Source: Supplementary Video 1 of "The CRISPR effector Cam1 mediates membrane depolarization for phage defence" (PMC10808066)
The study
The authors put a type III-A CRISPR locus carrying Cam1, from the bacterium Nitrosococcus halophilus, on a plasmid (pCRISPR) in Staphylococcus aureus RN4220. A second plasmid, pTarget, makes a target RNA when the inducer anhydrotetracycline (aTc) is added. If the CRISPR guide matches this RNA, the CRISPR response is switched on. They ask what this does to the host cells.

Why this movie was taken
It is the control for a companion movie of cells with a matching guide. These cells carry pTarget and pCRISPR(Δspc), which has no targeting spacer. Single panel, phase contrast, no fluorescent marker, 100x objective, in a CellASIC microfluidic plate at 37 °C. Plain medium (BHI) flows for the first 75 min, then BHI with 125 ng/ml aTc; the label at lower left gives the medium. One image every 2 min for about 8 h; the printed clock reads 0 hours in the first frame and 7 hours in the last usable one, possibly whole hours only. No scale bar is visible.

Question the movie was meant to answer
How do cells without a targeting spacer behave over time, before and after aTc is added?

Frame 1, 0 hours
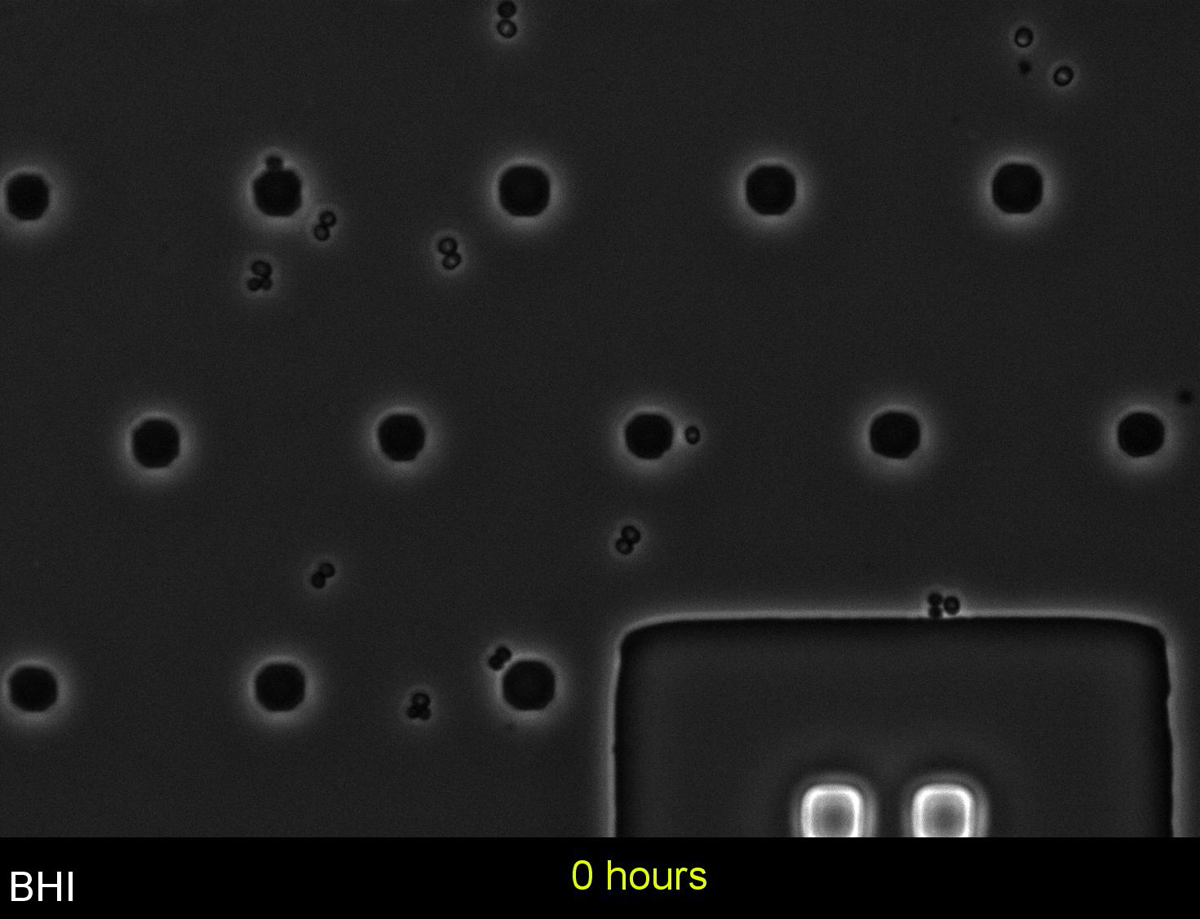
These are *Staphylococcus aureus* cells, round, non-motile cocci held in a flow chamber; the large dark discs and the walled block are chamber structures. Each coccus grows, builds a septum across its middle and splits into two daughters. Successive division planes differ in orientation and daughters often stay attached, so a growing lineage becomes a cluster.

The cells carry a type III-A CRISPR system. In such systems, a Cas10 complex uses its guide RNA to recognise a matching transcript, then makes cyclic oligoadenylates, second messengers that activate effectors. Cam1 is a membrane protein with a domain that senses these molecules, so its activation could affect the whole host cell. Here pCRISPR(Δspc) supplies no targeting guide: when aTc later induces the target RNA, the complex should not recognise it and Cam1 should stay idle. The control therefore tests whether aTc, target transcription or the plasmids themselves impair growth.

For now the cells are in plain BHI, with the target promoter presumably largely repressed. About a dozen sparse groups, from single cells to pairs and threes, have intact, rounded outlines. The touching pairs and threes fit recent division, but one frame cannot show growth rate, and phase contrast does not report Cam1 activity or membrane potential.

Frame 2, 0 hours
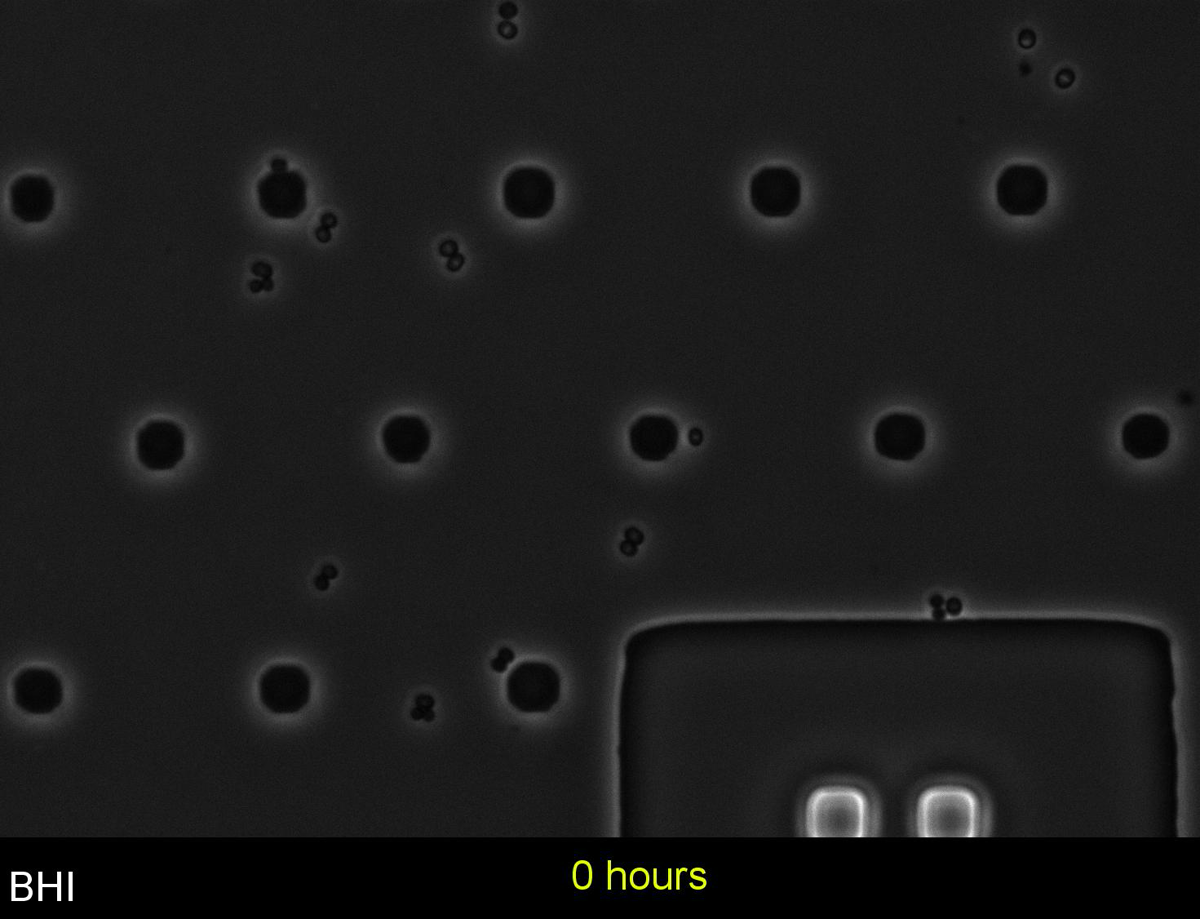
The cocci show no clear division or loss over this interval. The same sparse singles, pairs and small clusters remain, with rounded, intact outlines. The small common displacement of cells and chamber posts is stage drift, not motility.

This pause in visible change does not mean the cells are idle. In other work, *S. aureus* spends much of its cycle enlarging slightly and building a septum inside a nearly spherical cell, with little outer constriction. The daughters then separate abruptly, within milliseconds, when the peripheral wall cracks. Cells preparing to divide can therefore look almost unchanged here, and at this scale a small volume increase would be hard to detect. Some cells may also be in lag after loading into the chamber.

The medium is still plain BHI, so this remains the pre-induction baseline: the cells have not visibly lysed, but their growth rate is not yet established.

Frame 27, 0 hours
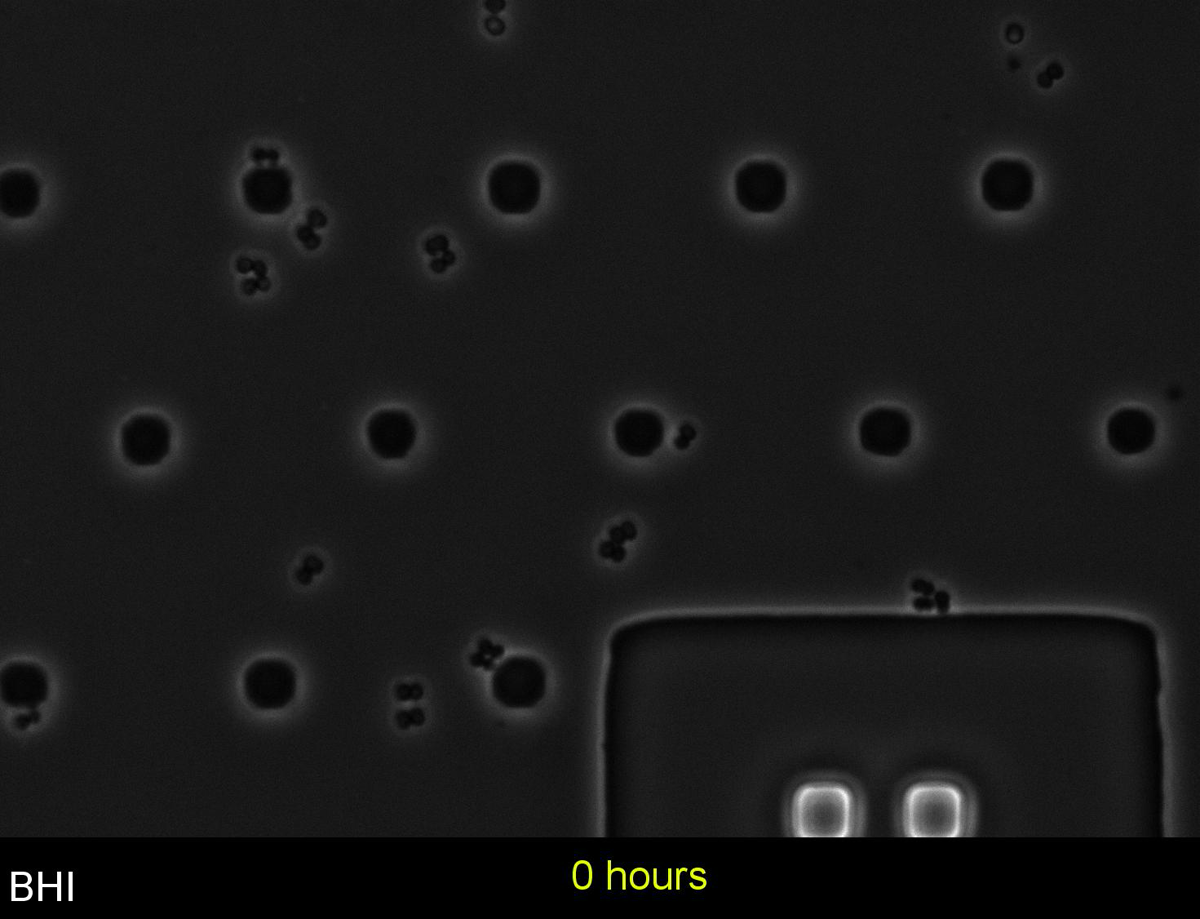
The cocci have left any lag and are now growing and dividing in plain BHI, which begins to establish the baseline. In under an hour, most lineages have gained cells and several have doubled: the single cell beside a central post is now a pair, the pair above the walled block is a four-cell cluster, and the trio on its wall has gained cells. The divisions are staggered, as expected for an unsynchronised population. Daughters mostly stay in contact, probably held by residual wall material, but one compact group has come apart into two pairs, so this attachment can fail.

Two pale-centred single cocci near the upper edge take different paths. One is replaced by a dark doublet within about four minutes, roughly a quarter of an hour into the movie; it probably split abruptly after finishing its septum, although an end-on pair tipping over could look similar. Its pale neighbour does not divide, and a cell in the pair at the upper margin also keeps its pale centre; they could be in longer lag, damaged or dead, and focus may add to the contrast. The new pair beside a post was probably carried in by flow. So carrying both plasmids does not prevent division before induction.

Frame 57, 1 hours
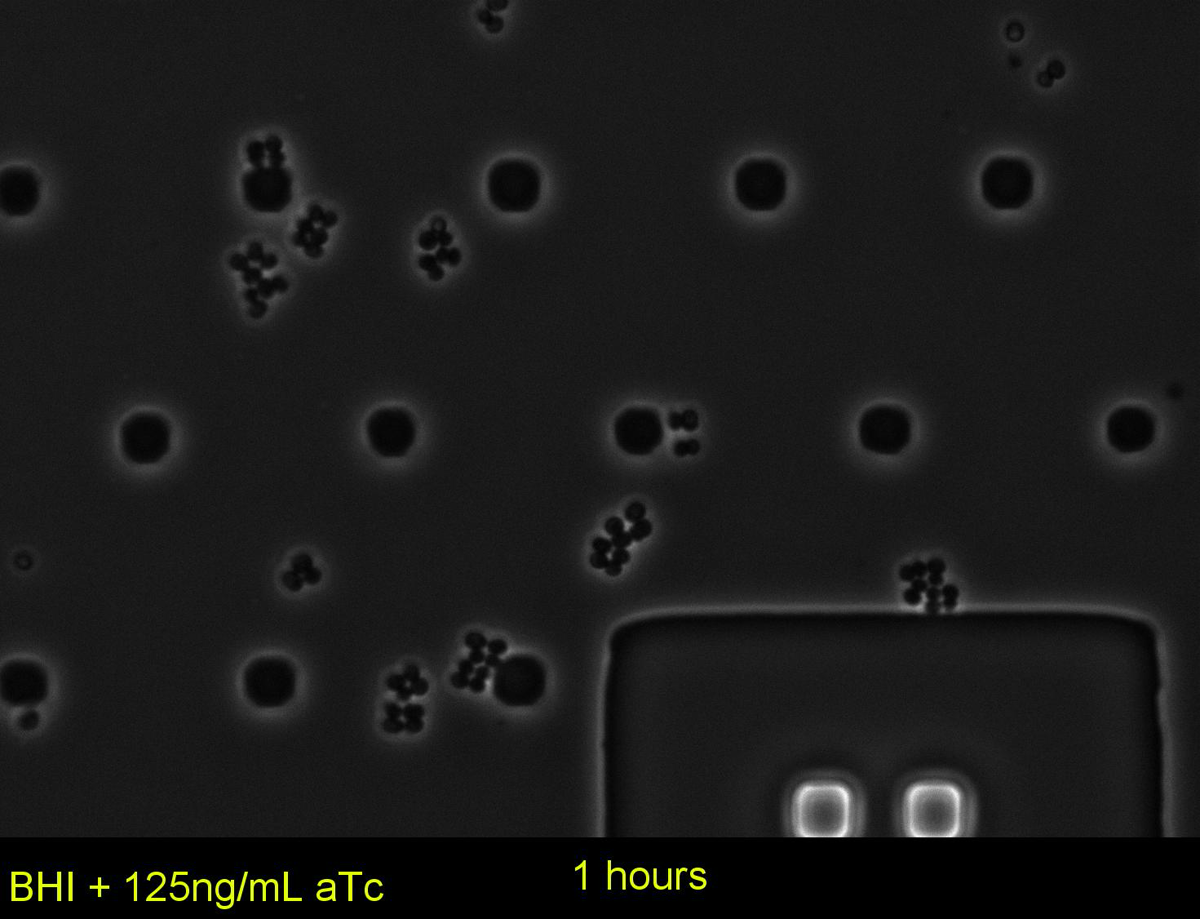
The cocci go on growing and dividing through the switch to aTc, with no visible pause or lysis. Most lineages roughly double over the interval: the cluster on the walled block goes from about five or six cells to about ten. The pair beside the central post passes through three cells to four, so its sisters divided at different times. It had three before the switch and reached four after it, and the four have now separated into two pairs.

In the cells, aTc is probably relieving repression of the target promoter by binding a Tet-type repressor. Without a matching guide, Cas10 should make no cyclic oligoadenylate in response and Cam1 should stay idle. Continued division fits this, but the movie shows neither transcription nor Cam1 activity, and exposure is still short.

The old pale single still does not divide. The doublet beside it has stalled: one cell has turned greyer and the other is slightly wider, without a new division. A second pale single arrives abruptly near the opposite edge minutes after the switch, so flow probably delivered it. The pale-centred cell at the upper edge has darkened and its group has gained a cell, so paleness there did not mean death.

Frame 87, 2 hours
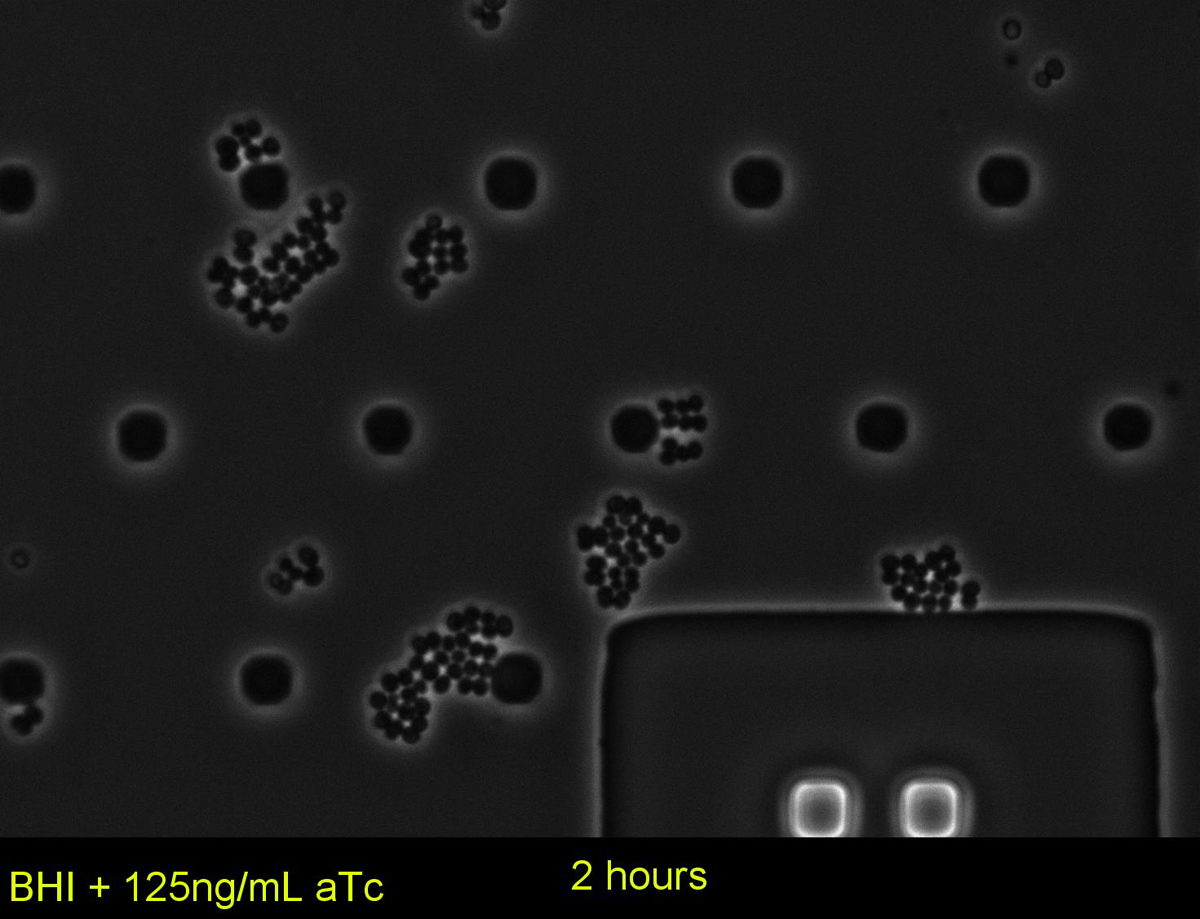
The cocci keep dividing well into aTc exposure, so neither the inducer nor, presumably, target transcription stops growth when no guide matches. In about an hour most lineages complete one or more divisions: the four cells beside the central post become about ten, and the cluster above the walled block's corner more than doubles. Growth does not visibly stall, which would be expected if Cam1 stayed idle, though Cam1 activity itself is not seen.

Changing division planes and daughters that stay in contact spread each lineage into an irregular patch, apparently one layer thick. Near the upper-left post and the lower post, neighbouring colonies meet as growth pushes cells into the gaps, without any motility.

The small isolated group lags, going from four cells to about six. One of its cells turns progressively paler and keeps its outline, perhaps losing dense contents through envelope damage, though a focus change is possible. The stalled doublet near the upper edge fails differently: one cell swells to about one and a half times the width of its dividing neighbours without splitting, so growth has probably come uncoupled from division. With no targeting guide, both are probably sporadic failures. The pale singles still do not divide.

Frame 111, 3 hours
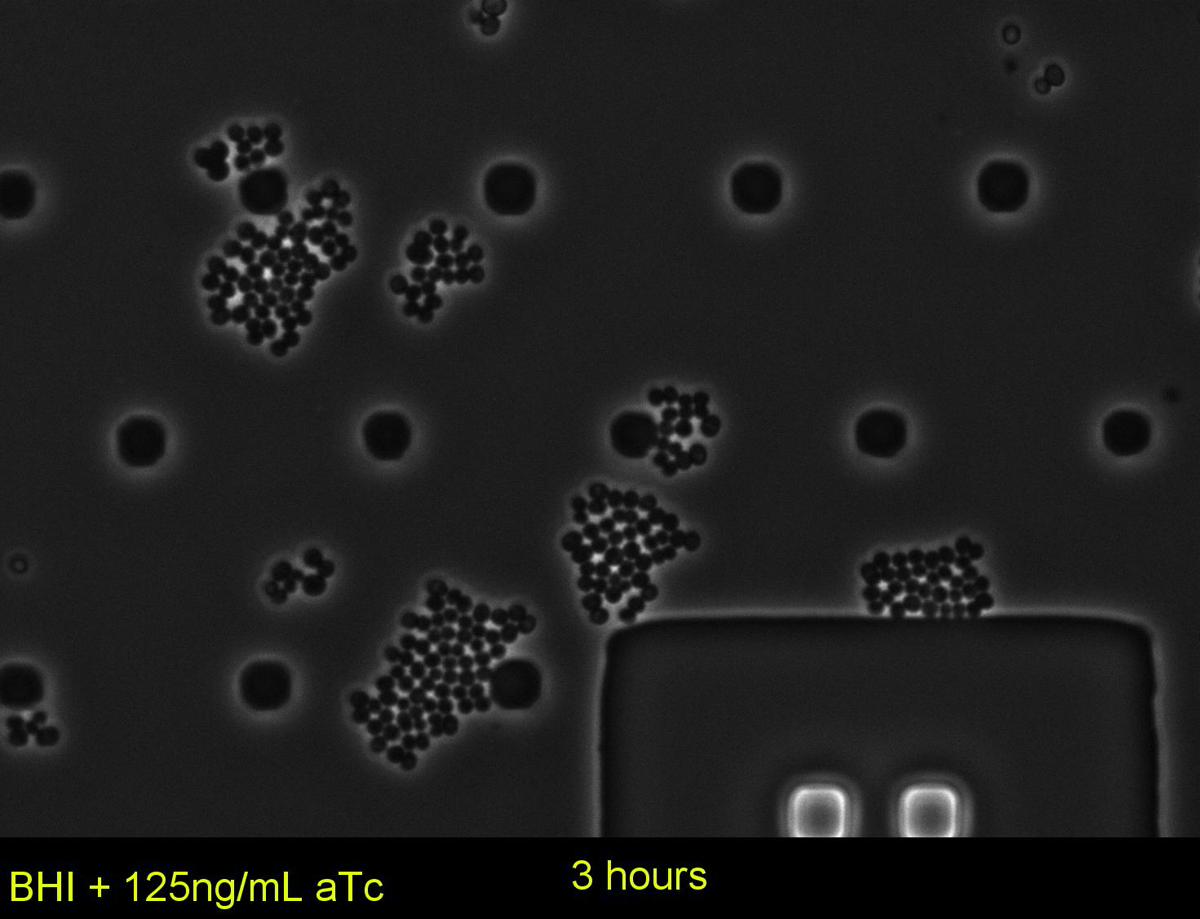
The cocci keep proliferating through a third clock hour, more than two hours into aTc, so prolonged induction without a matching guide still does not arrest the population. Most large patches gain roughly half to three-quarters more cells: the wall colony goes from about 19 to over 30, and the small group by the lower-left post goes from three to about six. This is modest for *S. aureus* in rich medium. Plasmid burden or a mild effect of aTc or target transcription could contribute, but the movie cannot separate them.

New daughters push their neighbours aside, filling the curved lower-post colony into a compact patch. Adhesion still fails locally: a few cells shift away from the upper-post group.

One cell beside the block-corner colony looks paler and detached, then becomes a dark pair in contact again, so its pallor was probably defocus rather than death. The small isolated group adds perhaps one or two cells despite its persistently pale member. The old pale singles remain undivided, and no wave of lysis appears.

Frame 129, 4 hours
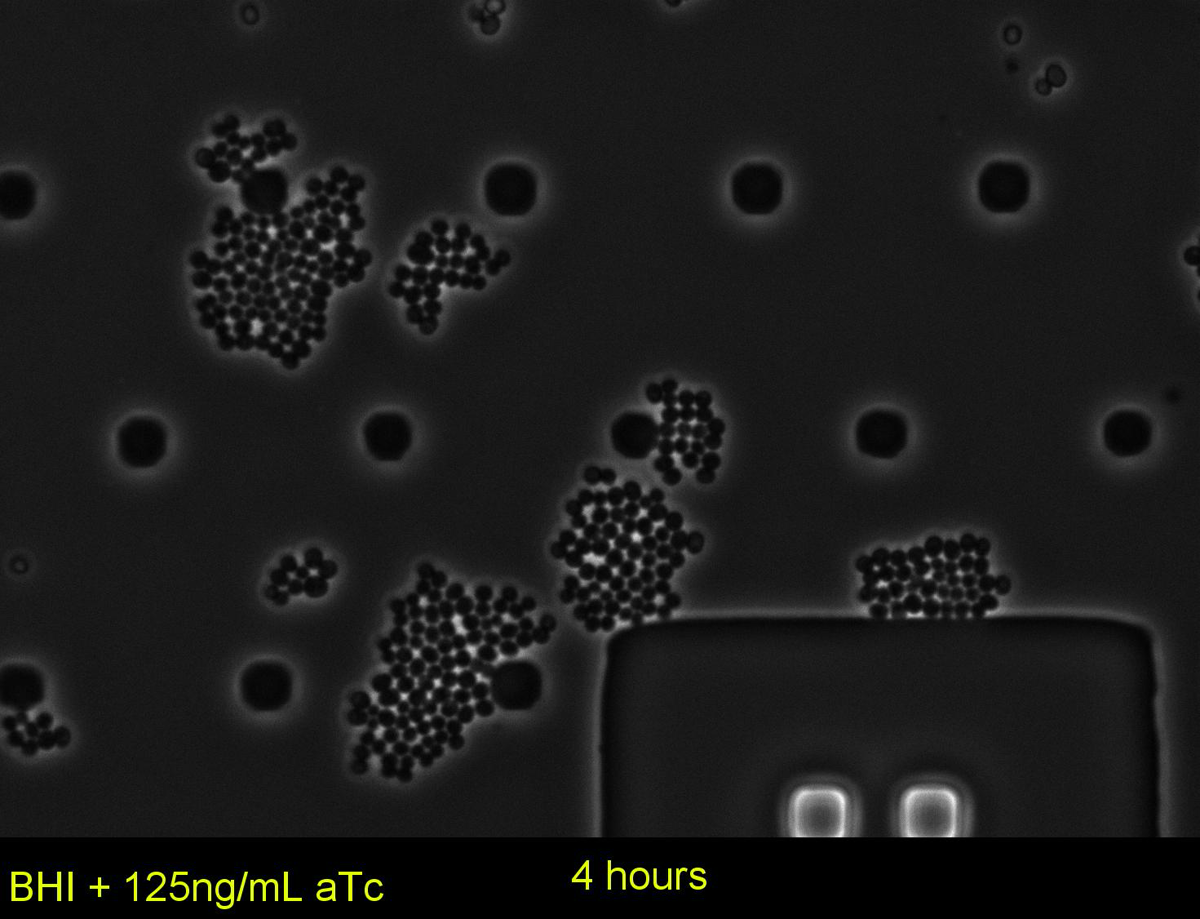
The cocci keep growing and dividing about three hours into aTc, so long exposure, presumably with target transcription on, still does not arrest cells that lack a matching guide. Over roughly 36 minutes most large colonies add perhaps a fifth to a third more cells, and the small lower-left post group goes from about six to eight or nine. At that pace a doubling takes over an hour, slow for *S. aureus* in rich medium. Plasmid or transcription burden, or aTc itself, could contribute, but the movie cannot separate them.

Growth also rearranges the colonies. A pair emerges at the edge of the block-corner colony, probably from one dividing cell, and brings it almost into contact with the central-post group. Gaps open inside the lower-post and block-corner colonies without obvious cell loss, so neighbours were probably pushed apart rather than lysed.

The isolated group gains at most a cell or so. A new pale single near the upper edge appears abruptly, probably delivered by flow.

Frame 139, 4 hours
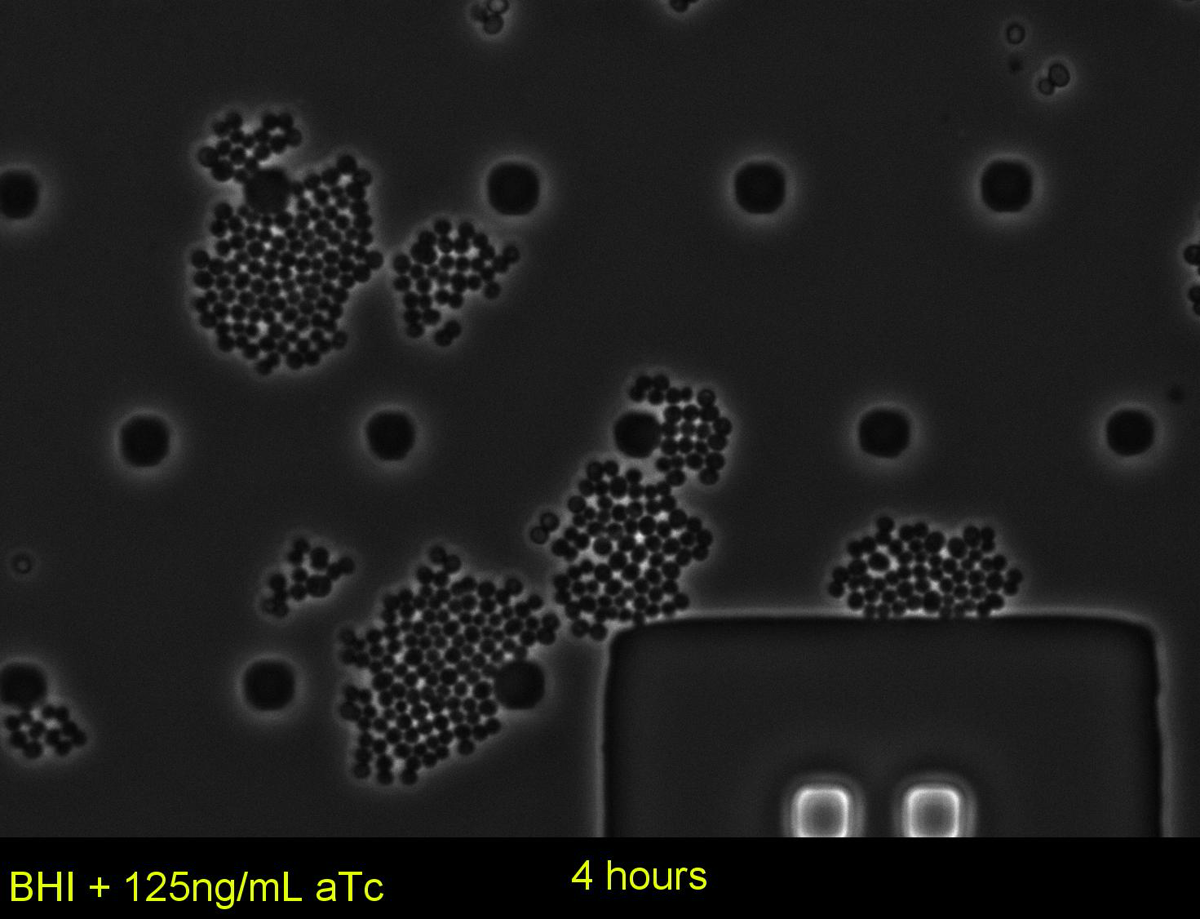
The cocci continue to grow and divide more than three hours into aTc, again with no arrest or lysis wave, as expected if Cam1 stays idle without a matching guide. Over 20 minutes, the wall colony gains cells, spreading along the wall and outward into the channel. The central-post group extends around its post and now touches the block-corner colony, while the lower-post colony has almost reached it from the other side. Several internal gaps close as cells divide or shift into them, so those gaps need not mark lost cells. The lagging isolated group also gains a few cells.

Pallor again looks largely harmless. A pale-centred cell at the edge of the block-corner colony and one at the tip of the upper-post colony's neighbour each give way to a dark doublet within a few minutes. The simplest reading is a rounded cell lifted slightly out of focus that then splits, though a tilted pair lying flat is possible; either way the cells are probably alive. A pale pair appears abruptly beside the block-corner colony, either lifted from it or carried in by flow. The pale single near the upper edge disappears, probably washed away. The old pale cells still do not divide.

